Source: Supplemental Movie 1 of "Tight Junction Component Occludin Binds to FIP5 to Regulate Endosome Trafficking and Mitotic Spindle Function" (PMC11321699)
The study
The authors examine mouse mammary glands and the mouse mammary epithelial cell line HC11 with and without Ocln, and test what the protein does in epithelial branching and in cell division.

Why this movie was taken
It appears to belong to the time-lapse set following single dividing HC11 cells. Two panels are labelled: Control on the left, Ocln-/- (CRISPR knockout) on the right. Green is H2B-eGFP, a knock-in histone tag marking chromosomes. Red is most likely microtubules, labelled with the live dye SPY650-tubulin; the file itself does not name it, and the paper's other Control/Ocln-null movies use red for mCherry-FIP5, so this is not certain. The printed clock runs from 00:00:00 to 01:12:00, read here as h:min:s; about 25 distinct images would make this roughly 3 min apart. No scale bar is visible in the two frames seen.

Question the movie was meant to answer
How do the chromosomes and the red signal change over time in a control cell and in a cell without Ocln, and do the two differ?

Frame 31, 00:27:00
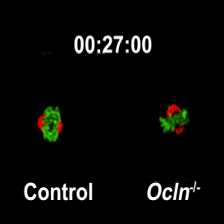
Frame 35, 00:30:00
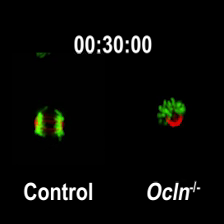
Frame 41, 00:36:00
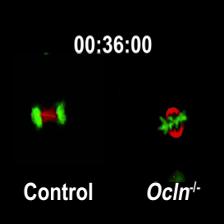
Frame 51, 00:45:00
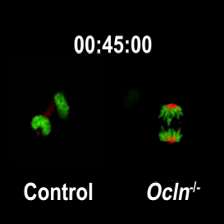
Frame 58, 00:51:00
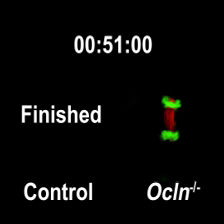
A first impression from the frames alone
The two spindles have different proportions: long and narrow in the knockout, short and wide in the control. Seen: estimated by eye on the contact sheets, pole-to-pole span just before anaphase is about equal to plate length in the knockout (42 min), but only a little over half of it in the control (24 min). After separation, the distance between sister sets divided by plate length is about 1.7 in the knockout (51 min) and about 1.1 in the control (36 min). The notes reported longer pole spacing but left unequal panel scale open. A ratio does not depend on scale, and the starting nuclei are similar in size in both panels. Inference: loss of Occludin could change cortical pulling, cell rounding or midzone sliding, giving more spindle elongation and tighter plates. Tilt of the control spindle or a looser, earlier plate in the control could also contribute, and there is one cell per genotype.

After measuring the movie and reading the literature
Stretched movie frame, not a longer mutant spindle
In the one pair of cells shown, the spindle without Occludin looks longer and narrower mainly because the picture is stretched about 1.2-fold vertically and the two cells happen to divide at right angles to each other.

What could not be tested comes first: there is one control and one Occludin-null cell, no depth, no rescue, and no other movie with a normal control/null anaphase pair (0 of 4 opened).

The first reader saw a long, narrow spindle in the null cell and a short, wide one in the control, and argued that ratios do not depend on scale. In raw pixels the contrast is there: pole span over plate length is 1.00 against 0.60 just before separation, and sister separation over plate length 1.77 against 1.14.

A ratio is safe only if both image axes share one scale. Here the word 'Control' is 1.22 times too tall for its presumed font, the control panel measures 93 by 112 pixels, and both starting nuclei are tall. In sister movies, 3 of 3 rounded mitotic cells fit ellipses 1.17 to 1.26 times taller than wide, while the paper prints them nearly round. The frames are stretched about 1.2-fold; whether in the deposited file or in decoding I cannot say. The null spindle is near-vertical and the control near-horizontal, so the stretch counts almost twice, about 1.46-fold.

Undoing it leaves 0.83 against 0.72 in metaphase and 1.48 against 1.37 for the reader's anaphase pair. Aligned on the first separated sisters, null and control run 0.87 and 0.90, 1.03 and 1.18, 1.48 and 1.37, 1.35 and 1.33. Corrected and turned by a quarter, the null cell resembles the spindle in Figure 3B.

Some measurements go against a complete explanation. Corrected metaphase ranges still do not overlap (0.76-0.92 against 0.68-0.72). Null sisters are farther apart in pixels from three minutes on, and at twelve minutes the ratios are 1.66 and 1.33. One control daughter leaves the plane by 48 minutes, which suggests tilt, but null daughters dim too. In Movie 8 the vertically dividing control is the raw 'long' cell in anaphase and the horizontal Fip5 knockdown the 'short' one, as stretch predicts, yet they still differ after correction. That shows at least that one HC11 control with its Occludin gene untouched reaches 1.42-1.50, so the null cell's values are not exceptional.

The paper, in the passages and figures I checked, reports slower prophase, more tilt and shorter astral microtubules, not spindle proportions. The nearest earlier study links Occludin loss to abnormal spindle poles and astral microtubules, not to this shape. I score the contrast as mainly an artefact; an Occludin effect on spindle shape is neither shown nor excluded by one pair of cells.

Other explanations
1. Real Ocln-dependent elongation or tighter plate: about 5%. For: the corrected residuals just listed. Against: anaphase ratios cross through +9 min; one shScrb control corrects to 1.42-1.50 over +3 to +12 min, above or within the null cell's 1.03-1.66; by-eye reading of Fig 3 gives control about 0.91, null about 0.78, the reverse order (rough, and I have not shown that 3A' is this control frame); n = 1 per genotype.
2. Tilt or focus loss in the control, for the late residual only: plausible (about 55%), untested without z. For: one daughter has mean 101 then 94 against 118 then 131 in its sister at 42 and 45 min; one left in plane at 48 min. Against: null daughters also dim (to 87 and 74 at 60 min), so dimming alone is not proof; tilt unmeasured.
3. Stage mismatch or bent, unaligned control plate, for the metaphase residual: plausible, untested; the null cell alone varies 0.76-0.92.
4. Unequal panel magnification: cancels in a ratio, so not the cause; anisotropy does not cancel.

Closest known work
Nearest: PMC6890460 (eLife 2019, opened in passages): OCLN at centrosomes, binds NuMA and RAN; loss of full-length OCLN gives altered poles, weaker astral microtubules, abnormal tilt, asymmetric spindle density and prolonged M-phase. Same protein and process, other cells; no long/narrow spindle in the passages read. PMC11321699 (source, opened in passages): same cells; shorter astral microtubules and more tilt, no spindle length. PMC6855566 (MYO5B, opened in passages): spindle misorientation, astral microtubules unaffected. PMC11717264 (CAMSAP2, opened in passages): stage-matched spindle-length method, different protein. What is left as new biology: nothing established; only a warning about shape measurements from these files.

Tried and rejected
Threshold 40-120 and stretch 1, 1.18, 1.21, 1.25: conclusion unchanged. Movie 8 as a clean swapped-orientation test: rejected. Raw, the vertical shScrb cell is long (metaphase 0.82-0.91, anaphase to 1.68) and the horizontal shFip5 cell short in anaphase (0.74-1.01), as stretch predicts, but after correction they still differ (1.10-1.64 v 0.87-1.17), so stretch explains only part and Fip5 loss or cell variation is confounded. shFip5 metaphase (one frame, 1.49 raw, 1.28 corrected) goes against a simple orientation rule; only one pole is clear and the axis fit is unreliable. Control dimming as proof of tilt: rejected, null daughters also dim. Spliced frames: none.

